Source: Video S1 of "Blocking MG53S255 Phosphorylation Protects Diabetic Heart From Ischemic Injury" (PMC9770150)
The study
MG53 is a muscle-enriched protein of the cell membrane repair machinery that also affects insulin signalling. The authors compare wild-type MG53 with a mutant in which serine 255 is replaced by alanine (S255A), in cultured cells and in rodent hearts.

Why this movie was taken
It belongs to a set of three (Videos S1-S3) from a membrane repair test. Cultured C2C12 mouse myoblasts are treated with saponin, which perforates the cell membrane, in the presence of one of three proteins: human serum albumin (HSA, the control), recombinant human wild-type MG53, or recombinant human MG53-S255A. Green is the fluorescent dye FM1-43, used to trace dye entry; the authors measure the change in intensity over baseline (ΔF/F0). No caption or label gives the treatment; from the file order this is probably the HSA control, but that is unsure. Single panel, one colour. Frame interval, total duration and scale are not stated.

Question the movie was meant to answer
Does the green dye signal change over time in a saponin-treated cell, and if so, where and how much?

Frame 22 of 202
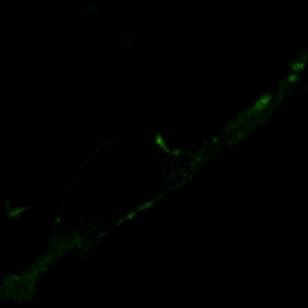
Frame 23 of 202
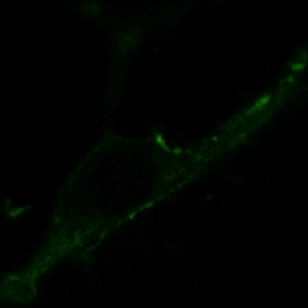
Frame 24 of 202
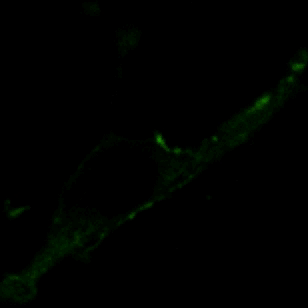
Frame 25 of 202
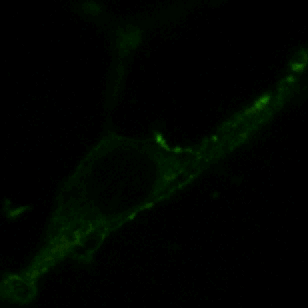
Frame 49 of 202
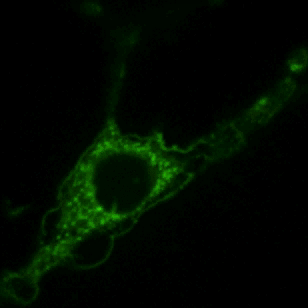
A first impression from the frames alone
The early-loaded far process empties next to the cell body and breaks into hollow compartments while the body floods. Seen: the process is filled with granular stain at frame 25, shows outlines with clearings at frame 31, and by frames 42-48 consists of thin membrane lines near the body plus separate rounded compartments farther out that persist to the end. The perinuclear cytoplasm gains strongly at the same time, so this is not general dimming. Inference: the process may be pearling or vesiculating after cytoskeletal failure, with organelles withdrawing or being swept out. If it seals off, the cell could isolate a leaking extension, but this could equally be passive disintegration.

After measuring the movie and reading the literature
Damaged muscle cell's arm balloons, clears, then beads
In one saponin-treated muscle cell, one of its three arms widens for a few seconds while stained contents clear from two stretches, then its walls crumple and it narrows into beads that fill with stain again, which looks like ordinary swelling and blebbing of a leaky cell.

What cannot be tested comes first: there is one cell, one focal plane, and no label for water, calcium or cytoskeleton. The sequence was seen in 1 of 3 processes of that cell, and in 0 of 4 process stretches in the two other movies.

Saponin makes holes in the membrane and FM1-43 then stains internal membranes. The upper-right process loads early. Between frames 25 and 33 (about 18-24 s if each 1.5 s acquisition fills two file frames, inferred) its contents part near the body: lumen stain falls from 20.3 to 7.0 while the perinuclear region rises from 23.6 to 45.4. Even frames repeat it, so this is not flicker or bleaching. A second stretch clears briefly (20.7 to 12.2) and the most distal never does. The first reader's 'hollow compartments' are therefore mostly wrong: by frame 59 the second holds more stain than before.

The process also widens. Near the body the walls move apart on both sides, from 23 px at frame 29 to 35.5 at 33, and return to 22 at 41. They are taut at 31-35 and folded later. A stain-free bleb on the body grows over the same frames. A stretch farther out narrows from 34.5 to 24 px and a cross-line remains.

Some measurements go against a simple balloon. Fixed-threshold width in the middle stretch does not fall back; one strip right at the body gives the opposite trend; the body bleb stops growing but does not deflate. Brightening explains part of the early widening, since a control process also seems to widen as it loads.

I favour swelling with membrane lifting off its core, at about 70%. Clearing, local widening, bleb growth and folding are seen; water entry, detachment and the cause of collapse are inferred. Withdrawal of the core may contribute. A local height change cannot be excluded, though walls are sharpest when the lumen is emptiest. Sealing-off is untested: bead and body both keep gaining stain, which shows no protection but does not disprove closure.

The paper plots only mean dye entry; Fig. 4G shows this cell at 120 s, after the event. PMC3758302 already describes blebbing in elongated neural processes as beading. What is left is a cell type, a trigger and a timing, in one process, with no conclusion about MG53.

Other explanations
1) Withdrawal or contraction of the core pulls organelles apart and opens the gap (about 15% as main cause; may act together with swelling). For: one process only; the core edge at the body stays sharp and stain gathers on both sides. Against: walls move outward at the same time and the second lumen refills within about 10 s. 
2) Sealing-off that isolates a leaking process (about 5%). For: cross-line at ~97 px and a narrowed stretch at 102-120 px. Against: the distal bead still gains stain (128-165 px: 29.6 at frame 59, 51.3 at 201) and the body keeps loading (83.0 to 207.5), so no protection is seen. Dye in the bath can reach a sealed bead from outside, so continued loading does not disprove closure. Continuity not tested.
3) Local focus or height change (about 10%). For: lower-wall half-width broadens after frame 33 (62-80 px: 4.0 at frame 33, 5.5-6.0 at 41-59); a process that swells upward looks hollow at mid-plane. Against: walls are sharpest exactly when the lumen is emptiest (4.0 px at frame 33), the far stretch does not clear, drift is under 1 px. The first reader's z-stack test cannot be run.
4) Bleaching, scaling or flicker (below 1%): both parities agree and the body brightens while the lumen dims.

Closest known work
PMC3758302 (opened, passages): nearest. Pathological blebbing is the bilayer separating from its skeleton; in elongated neural processes it takes the form of beading or pearling, sometimes reversible. Same: injured cell, swelling and blebbing, beaded process. Left as new: only the cell and trigger (saponin-treated C2C12 myoblast) and the timed clear-then-refill of the lumen, in one process.
PMC3931818 (opened, passages): pore-damaged HEK 293 cells; blebs free of organelles repair pores. Different: blebs, not a process.
PMC8293990 (opened, passages): osmotic swelling and blebbing in pyroptotic astrocytes; no process beading in the passages read.
PMC3210454 (opened, passages): pneumolysin-treated astrocytes retract processes within 30 min, actin-dependent; in that paper 50% hypotonic medium did not change glial shape, so swelling alone need not deform processes: a point against my reading by analogy.
PMC4395349 (not opened, abstract opening): blebs as a pressure valve under osmotic stress.

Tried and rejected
The relative-threshold silhouette of a check (28, 44, 30 px at frames 25, 33, 49) is no longer relied on alone: its threshold follows brightness, and at 35-60 px it can include the cell body. It was repeated with fixed thresholds, wall peaks and even frames. Proximal widening stands; deflation of 62-96 px is method-dependent. Wall peaks at axis 38-48 gave a contrary result (34.5 px at frame 29, 20 at 33), probably because the body edge enters the strip; not used, but it counts against a uniform widening right at the body.
A whole-field map of transient stain loss was not specific: median worst frame in the main movie 55-56, where brightness dips intrude; not used. Vertical-process and lower-left controls were brightness-limited: their fixed-threshold widths rise as they load, so subtle swelling there would be missed. The lower-left process has a slight dip (11.3 to 8.9, frames 37-61), not counted as clearing. Ten searches (15-17, 20-22, 27, 28, 32, 33) found no paper on this exact sequence; that cannot prove absence.

